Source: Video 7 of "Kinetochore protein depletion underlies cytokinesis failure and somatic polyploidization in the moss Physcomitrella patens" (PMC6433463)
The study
The authors characterise conserved kinetochore proteins, which connect chromosomes to spindle microtubules, in the moss Physcomitrella patens. They tag the proteins to see where they are, and lower their levels by inducible RNAi to see what they do in dividing protonemal cells.

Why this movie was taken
It compares individual dividing cells of a control line and two RNAi lines. Rows from top: GH (control parental line), CENP-A exon RNAi, SKA1 5'UTR RNAi, then a second CENP-A exon and a second SKA1 5'UTR cell. The RNAi rows are grouped by labels at the left. CENP-A is a centromeric histone; SKA1 is an outer kinetochore protein. RNAi was induced with 5 µM β-estradiol 5–6 days before imaging. Columns: histone H2B-RFP (chromosomes and nuclei; magenta in merge), GFP-tubulin (microtubules; green in merge), merged. Live confocal imaging, single focal plane, every 2 min. Printed clock, apparently h:min, runs from -00:04 to 01:40; the caption does not define time zero. By the last frame only the fourth row still has an image; the others are blank. Scale bar 10 µm.

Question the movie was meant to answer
How do chromosomes and microtubules behave during and after division in the knockdown cells compared with the control, and how does this differ from cell to cell?

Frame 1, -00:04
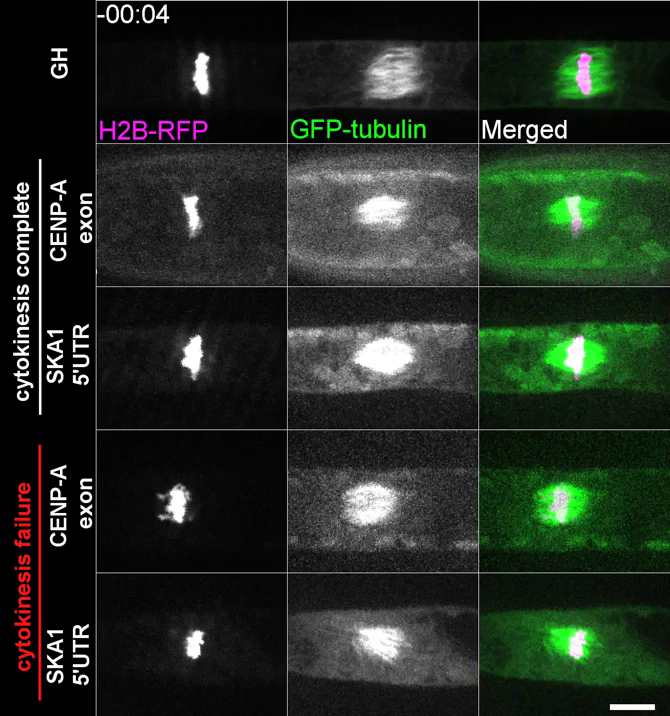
Each cell belongs to a moss protonemal filament and is caught in mitosis, with H2B-RFP marking chromosomes and GFP-tubulin the microtubules. Plant cells lack centrosomes, so the spindle self-organises around the chromosomes. CENP-A chromatin specifies where each kinetochore forms, and outer proteins such as SKA1 help couple it to microtubules. Normally sister chromatids separate at anaphase, then the phragmoplast, a microtubule array between the daughter nuclei, guides vesicles that build the cell plate outward to the side walls. Lowering CENP-A or SKA1 tests how chromosome attachment affects segregation and, as the authors' labels announce, whether division is completed.

All five cells have a bipolar spindle and no separated chromatid sets, so they are in metaphase or nearing it. The control holds its chromosomes in a compact plate across ordered microtubule bundles. The first CENP-A and SKA1 cells are also largely aligned, though the CENP-A plate extends past the spindle's dense part on one side. The second CENP-A cell is clearly different: chromosomes project from the plate toward one pole, consistent with weak or faulty attachment, although incomplete congression at this moment could look the same. The second SKA1 cell has a short, uneven plate, but a single focal plane may miss some chromosomes.

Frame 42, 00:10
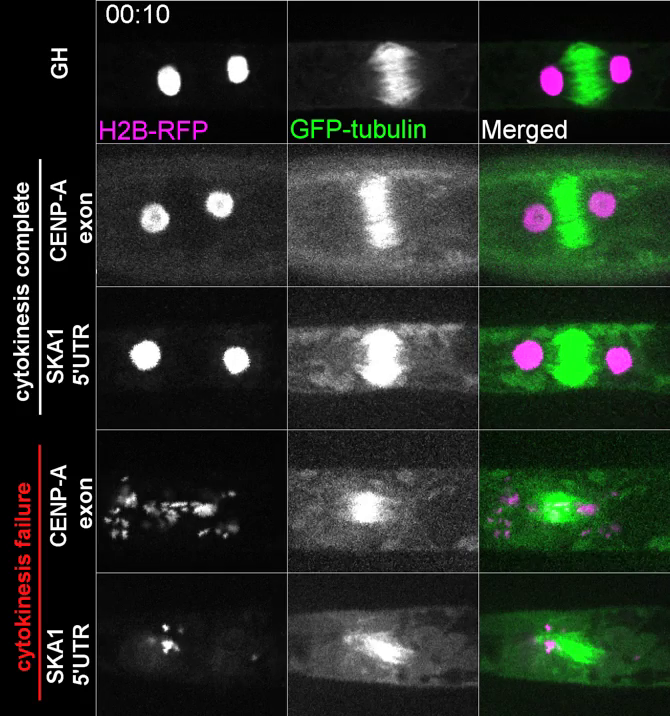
Within minutes, the control and the first two RNAi cells pass from anaphase to building a phragmoplast, whereas the other two fail to form two chromosome sets. The control separates its chromatids cleanly at about 00:00. By 00:10 they are compact daughter masses, and the spindle microtubules have given way to a two-sided phragmoplast, shorter than the spindle but widening toward the side walls.

The first CENP-A cell stretches lagging chromatin between its sets at 00:02, but the bridge is gone from this plane by 00:04. The first SKA1 cell separates slightly later, with a brief laggard. Their phragmoplasts still widen, so mild segregation errors do not block this step.

The two severe cells loosen their plates at 00:00, just as control sisters part, so they may enter anaphase on faulty attachments; loss of cohesion on a spindle still in metaphase could look the same. In the second CENP-A cell, chromosomes spread along the spindle and beyond it, some staying as bars inside the tubulin, while the array shrinks to a compact central mass. The second SKA1 cell has a slanted bundle that lengthens a little, with most in-plane chromatin near one end. Neither array widens, although delay remains possible.

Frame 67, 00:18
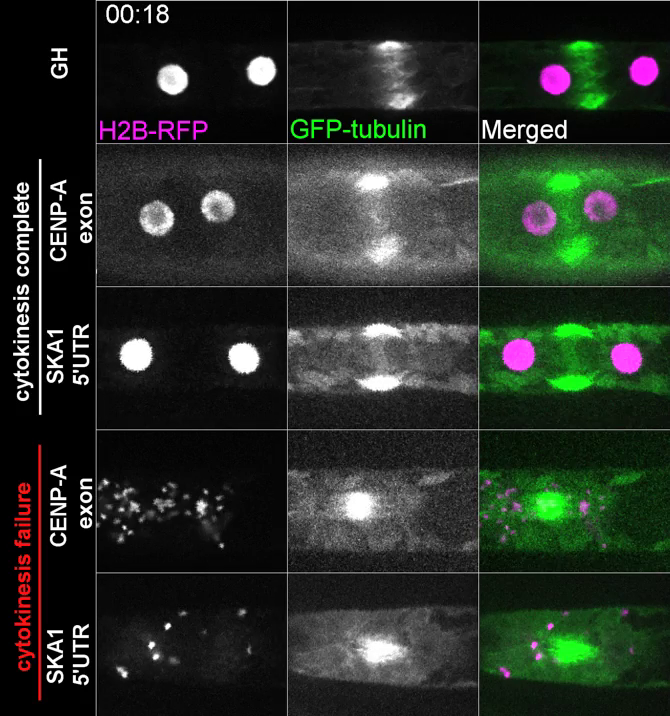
The control and the first two RNAi cells are building their cell plates outward. Their phragmoplasts lose microtubules at the centre and keep them at the edges, which in plants generally reflects depolymerisation where the plate has formed and new polymerisation at the leading margin. The first SKA1 cell hollows out by 00:14 and reaches both side walls; the first CENP-A cell follows, while the control still has some central microtubules at 00:18. Daughter nuclei swell as chromatin decondenses, and the dark centres in the first CENP-A cell's nuclei are probably re-forming nucleoli.

The other two cells have not made this transition. Their tubulin stays a compact central mass about 7 µm or less across, half the control's phragmoplast width, rounder in the CENP-A cell and more elongated in the SKA1 cell, with no hollow centre or advance to the walls. Whether they are delayed or blocked cannot yet be told. Most of their chromosomes spread farther as separate specks, some near the cortex, as if no longer held by spindle fibres, but in the CENP-A cell a few bars of chromatin still lie within the tubulin. Chromosomes lingering in the midzone, and the lack of two clean masses flanking it, may keep the array from organising into an expanding phragmoplast.

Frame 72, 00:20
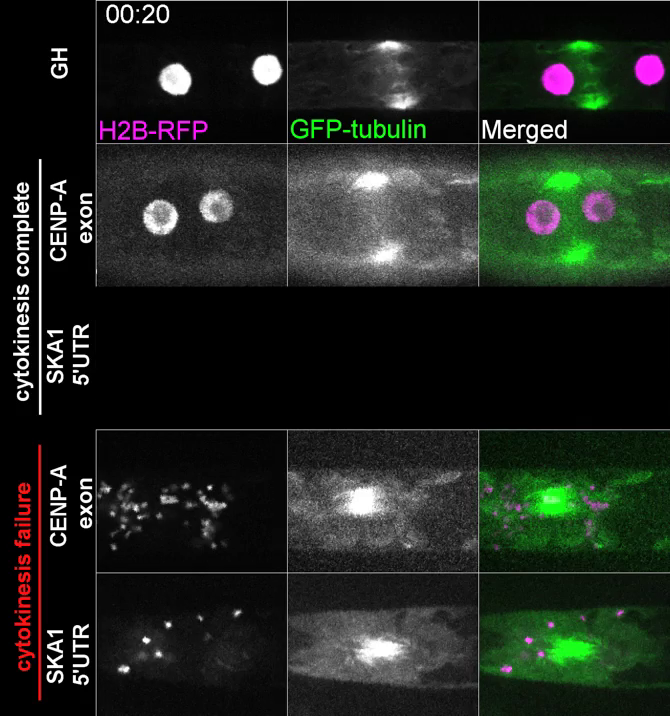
The control now catches up with the first CENP-A cell. Its remaining central microtubules have largely gone, leaving dense tubulin only where the phragmoplast meets the side walls, as expected when the cell plate is nearly complete and only its margin is still growing. The first CENP-A cell also keeps tubulin at both walls, so its earlier laggard has not stopped plate expansion. The first SKA1 cell's recording ends here, with its phragmoplast last seen at the walls, so final disassembly is not shown.

In the second CENP-A cell, a short bar of chromatin still overlaps the tubulin mass and lies along the spindle axis, while other chromosomes are scattered on both sides. Such a persistent laggard may help sustain microtubules there or hinder phragmoplast expansion, though overlap does not prove attachment. The second SKA1 cell barely changes. Neither array hollows or expands, and the chromatin stays in separate specks or small clumps rather than forming two daughter nuclei.

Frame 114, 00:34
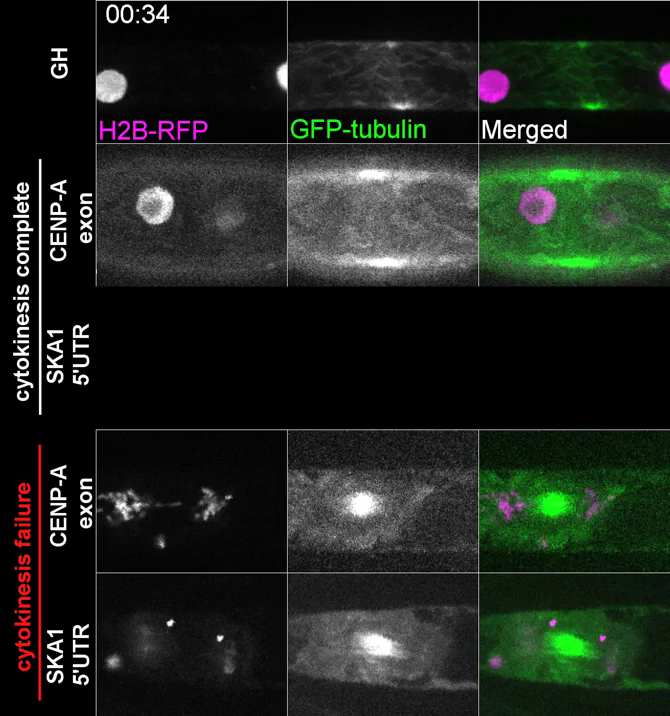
The control is finishing division and returning to interphase: its phragmoplast dwindles to small remnants at the side walls, fine microtubules fill the cytoplasm, and the daughter nuclei move far apart. The first CENP-A cell's tubulin flattens against the walls, consistent with a phragmoplast that has reached them and is disassembling. Its nuclei stay closer together, and one is now mostly out of focus.

In the second CENP-A cell, the scattered chromosomes gather late, from about 00:26 and mainly between 00:30 and 00:34, into two irregular clusters flanking the tubulin mass. The bar within the mass thins to a strand between them, and one clump stays outside. Residual microtubules may carry the chromosomes, or they may stick together as mitosis ends. More than thirty specks were in one plane at 00:22, so sister chromatids may already be apart, although elongated pieces can be counted twice. The second SKA1 cell also has hazy, out-of-plane chromatin on both sides, so its few sharp specks undercount its chromosomes.

Both tubulin masses remain compact and have narrowed further, to about 5.6 µm. With chromatin still condensed, both cells look delayed. Their arrays could be lingering spindles, perhaps held by the spindle checkpoint, or anaphase midzones that fail to expand; the scattering alone does not decide.

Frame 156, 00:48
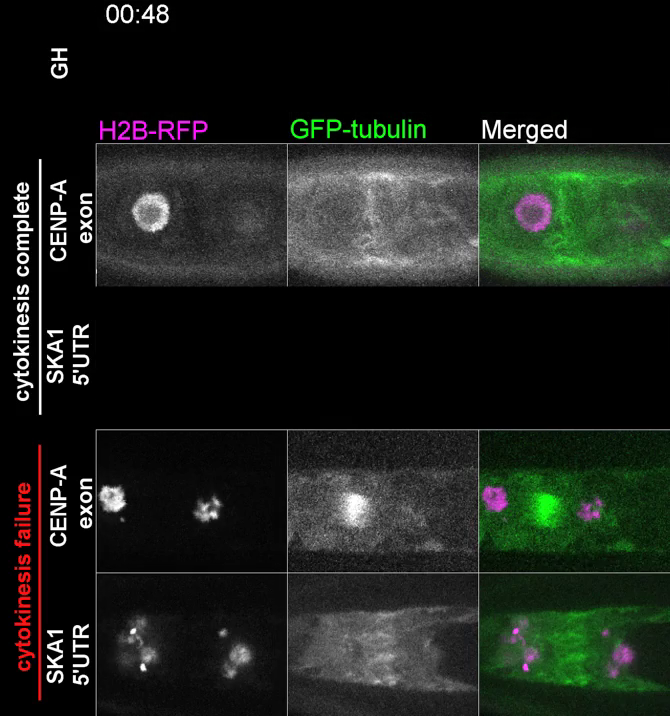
The second SKA1 cell leaves mitosis and only then spreads its microtubules. Its condensed clumps soften into small rounded, partly hollow bodies on both sides from about 00:40–00:42, probably reforming as multiple small nuclei, while a few specks stay compact. The slanted bundle shortens and fades, widens from 00:44, and by 00:48 is a weak, streaky, phragmoplast-like array spanning most of the cell's width, about 30 minutes after the control's reached the walls.

The second CENP-A cell lags: its clusters tighten, and its tubulin mass broadens across the cell axis from about 5 to nearly 8 µm but stays central. The chromatin strand in its midzone disappears by 00:42, as this broadening starts. Clearing the midzone might permit expansion, but one coincidence, and a strand that could have left the focal plane, cannot show cause.

Both courses fit delay rather than a permanent block. The spindle checkpoint could be responsible, though nothing here reports its activity. Microtubules spreading toward the walls do not prove that a cell plate forms.

The control loses its last wall-side remnants before its recording ends after 00:40. In the first CENP-A cell, wall-side tubulin fades while a thin microtubule line sharpens between the nuclei, probably lining the new cross wall.

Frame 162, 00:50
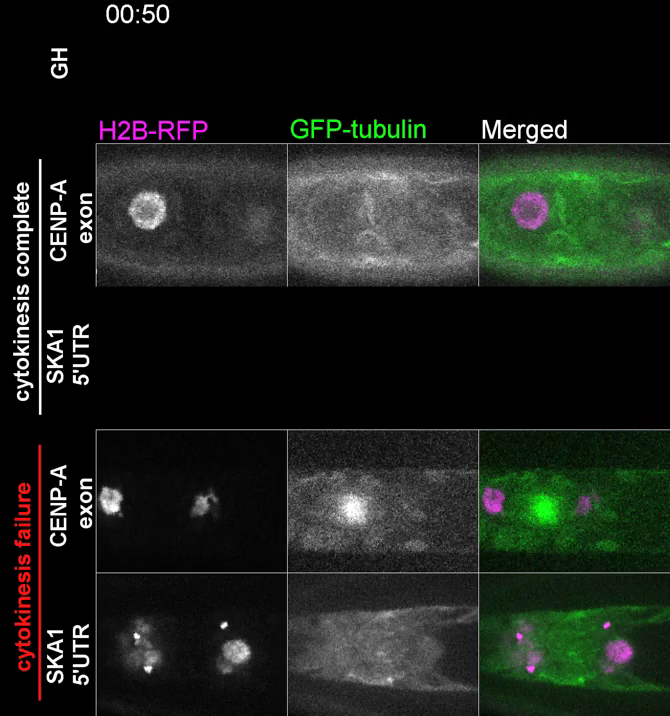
The second SKA1 cell dismantles its short-lived phragmoplast-like array: the streaky midzone microtubules seen at 00:48 are gone two minutes later, leaving diffuse tubulin, strands along the cortex and small foci near both side walls. The paired foci resemble the control's wall-side remnants, so the array may have cleared after reaching the walls, but it could equally have collapsed without building a lasting plate; tubulin alone cannot tell. One large chromatin clump is now rounded like a re-forming nucleus, while tiny bright specks beside both groups stay compact. These are probably stray chromosomes left outside the main nuclei, likely micronuclei.

The second CENP-A cell still holds a compact central tubulin mass between two irregular, condensed clusters. The mass is rounder again, so the broadening I read as a start toward a phragmoplast was not sustained.

The first CENP-A cell changes little: its nucleus keeps a dark, probably nucleolar centre, and the microtubules between the nuclei now look broken and curved.

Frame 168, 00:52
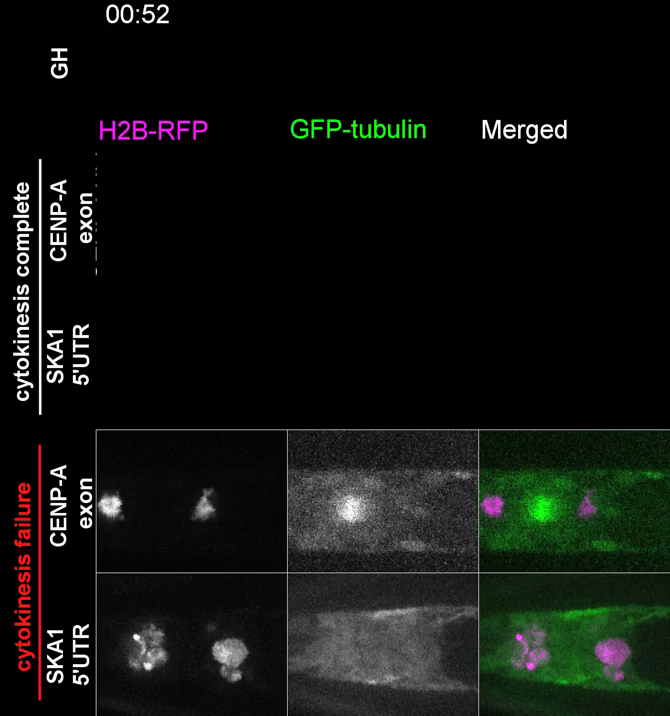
The second SKA1 cell is settling into an interphase-like state with unevenly packaged chromatin. On one side a cluster of small lobes surrounds a few bright, compact specks; on the other a large rounded nucleus has a smaller body against it. Chromosomes that reach the poles in scattered groups would probably be enclosed separately in this way. The lobes sharpened and one isolated speck faded within two minutes, so a focal shift probably accounts for much of the change. My micronuclei reading therefore needs softening: some specks may be dense chromatin within the lobed cluster. Tubulin stays diffuse between the groups, with no midzone array re-forming, but remains thickened along both side walls flanking the former midzone. This favours an array that reached the walls over one that collapsed inward, though it does not show whether a plate was built.

The second CENP-A cell remains stalled, its compact tubulin mass still between two condensed clusters, so the two severe cells now differ clearly in timing. The first CENP-A cell's recording has ended, leaving the fate of its curved microtubules unseen.

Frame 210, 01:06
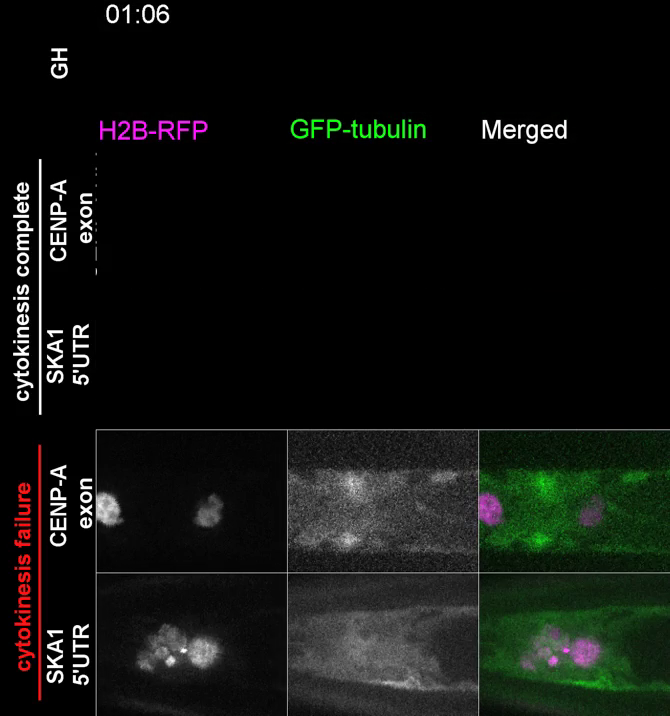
The second SKA1 cell now shows that no intact cell plate separates its chromatin: the lobed nuclear cluster and the large rounded nucleus both move inward, halving the distance between them from about 22 µm at 00:48 to 11 µm at 01:04, and are touching in one focal plane by 01:06. Control nuclei moved apart instead. Tubulin persisted on both side walls until about 01:00, like the control's remnants, so the brief array probably reached the walls yet left no lasting partition. In the study's FM4-64 movie, another SKA1-depleted cell with persistent lagging chromosomes likewise shows no continuous plate. Microtubule-based nuclear transport probably brings the nuclei together, in what is now effectively one multinucleate cell. A few compact bright specks persist among them, so some chromatin remains unevenly packaged.

The second CENP-A cell was delayed, not permanently stalled. Its central tubulin mass fades through 00:58, spreads into a weak band across the cell by 01:00, and has already hollowed by 01:02 into two foci near opposite side walls, still present at 01:06. This is the outward sequence of a phragmoplast, about 45 minutes after the control's. Its chromatin clusters become smoother and rounder, consistent with mitotic exit and decondensation. Whether its array has built a plate remains unseen.

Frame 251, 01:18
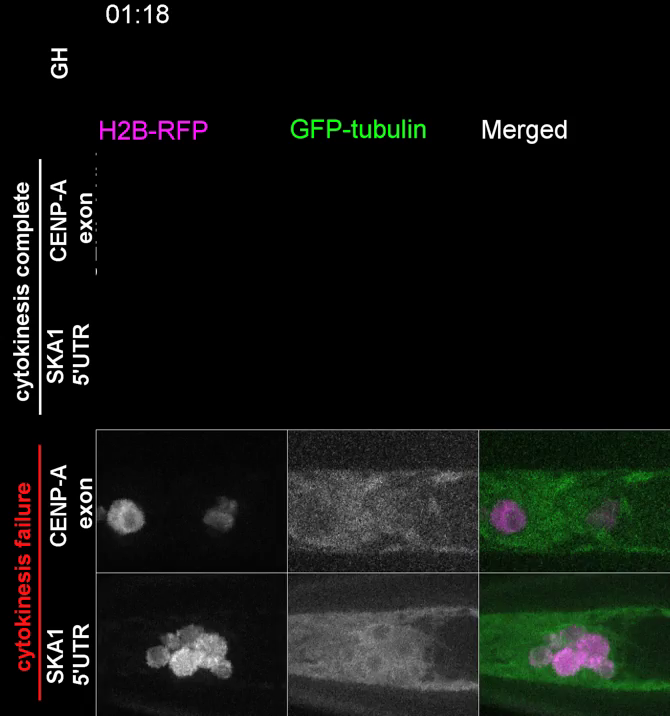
The second SKA1 cell is now an interphase-like cell with many nuclear compartments crowded together in one cytoplasm. At least six rounded, soft-edged lobes press against one another, and dark gaps in the tubulin signal match several of them, so these bodies exclude tubulin as enclosed nuclei would. They replace a single nucleus with bright specks within two minutes at 01:14, which must be mostly a focal shift rather than fragmentation. Lobes that then hold their positions to 01:18 support separate packaging of poorly gathered chromosomes. A tubulin band beside the nucleus from 01:08, sharpest and curved at 01:12, could be perinuclear microtubules or a partial plate remnant.

The second CENP-A cell finishes dismantling its late phragmoplast-like array: one wall-side focus fades by 01:08, the other by about 01:14. One nucleus rounds and gains a dark, probably nucleolar centre, while the other stays lobed. The nuclei stay about 23 µm apart and shift slightly in the same direction, so the failed cytokinesis labelled by the authors is not yet evident from their positions.

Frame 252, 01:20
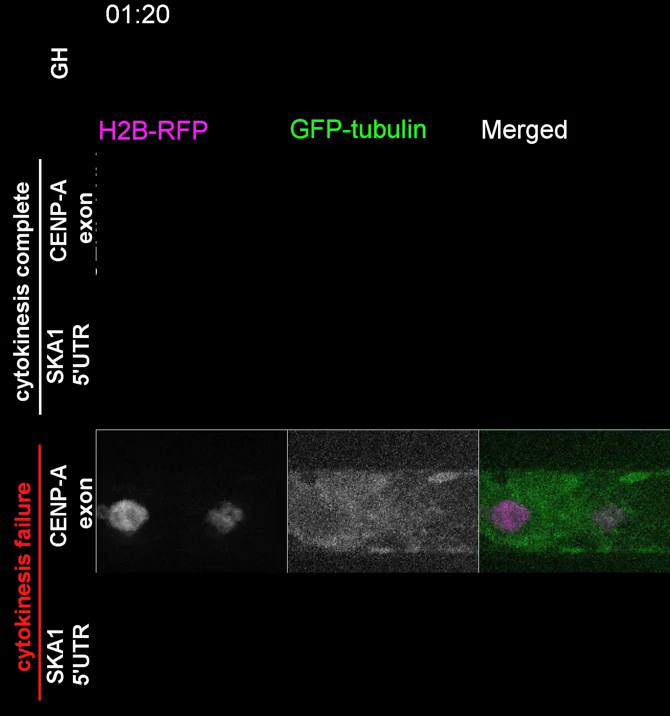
The second CENP-A cell stays in an early interphase-like state, with little real change in two minutes. Tubulin remains diffuse through the cytoplasm, with short streaks along the cortex and no array re-forming between the nuclei. It also shows no line of microtubules like the one that sharpened between the first CENP-A cell's nuclei. This fits a missing cross wall but does not prove it, because tubulin does not mark the plate itself.

The rounder nucleus's dark centre is less distinct than at 01:18 and the other nucleus shows its lobes differently, probably because the focal plane cuts them at another level. A small, dim chromatin body persists beside the rounder nucleus and could be a micronucleus made from chromosomes that missed the main cluster. Both nuclei shift slightly in the same direction, so their separation hardly changes.

The second SKA1 cell's recording has ended, with its crowded nuclear lobes last seen together and no sign of separation.

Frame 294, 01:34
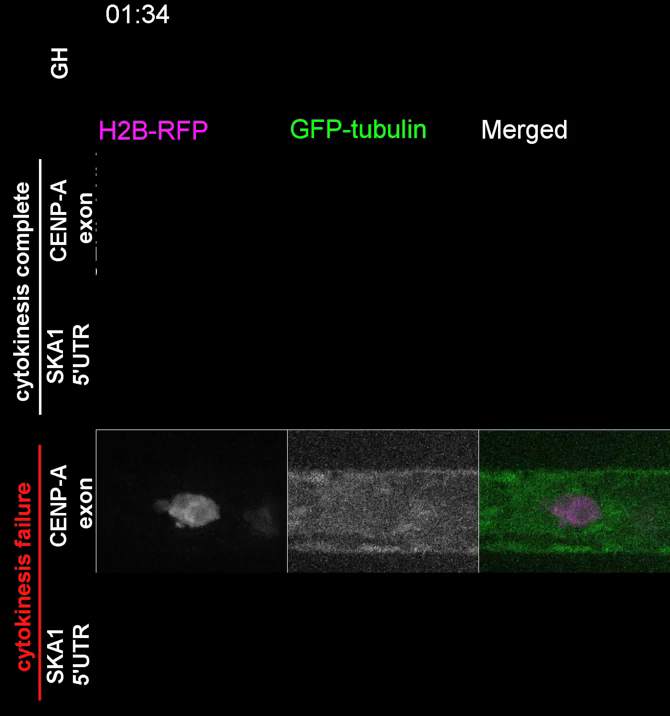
The second CENP-A cell now behaves as though no complete wall divides it: the rounder nucleus travels along the cell toward its sister, crossing the region where the late phragmoplast-like array had stood. Until about 01:28 both nuclei shift the same way by about 8 µm and the gap even widens slightly; tubulin texture along the side walls stays nearly in place meanwhile, so this is mostly nuclear movement rather than sample drift. The rounder nucleus then continues at about 1.4 µm per minute while the other nearly stops, and their separation falls by about a third. What nuclear positions could not show before is now becoming visible, later than in the second SKA1 cell.

The moving nucleus stretches along the cell axis, as if pulled, probably by motors on cytoplasmic microtubules; in this moss, KCH kinesins mediate nuclear positioning (PMC8298521). Its small chromatin bodies travel with it, so they are attached or carried along, while its dark nucleolar centre persists. Tubulin stays diffuse and cortical, with no line between the nuclei. The lobed nucleus dims mainly because it leaves the focal plane.

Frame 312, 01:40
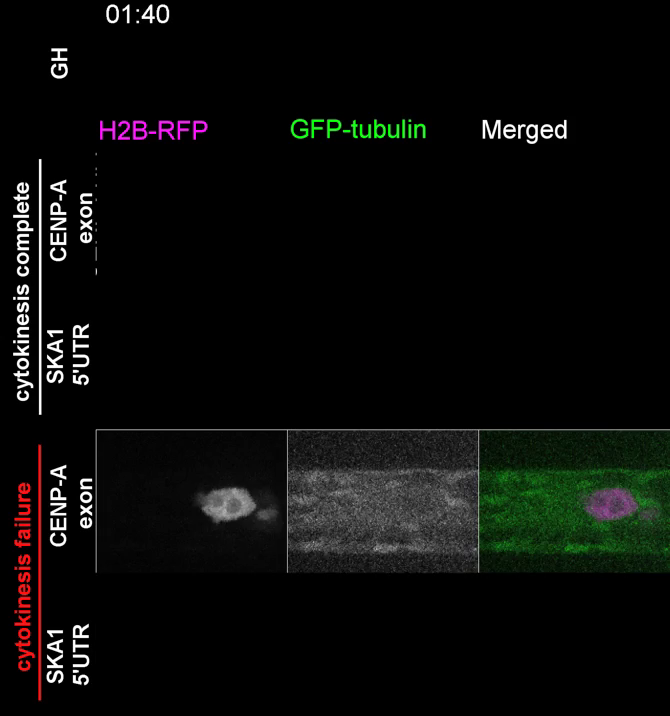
The second CENP-A cell brings its two nuclei almost into contact, strong evidence that no intact wall separates them. The rounder nucleus, already past the former midzone, advances steadily until its leading edge reaches the lobed nucleus at 01:38–01:40. The lobed nucleus barely moves, and the distance between their centres falls by about 40%, from roughly 17 to 10 µm, which drift cannot explain. This matches the second SKA1 cell's outcome, reached later after a longer mitosis. Together, the two cells suggest that a late phragmoplast-like array can reach the walls and clear without leaving a lasting partition.

Transport is probably driven by motors on cytoplasmic microtubules. Short tubulin streaks appear near the lobed nucleus from 01:36, but no continuous track is visible. The small chromatin bodies still travel with the moving nucleus, which now shows two dark, probably nucleolar regions. The lobed nucleus reappears as small lobes, so its earlier dimming was indeed focal. The movie ends with the nuclei abutting; fusion is not shown.

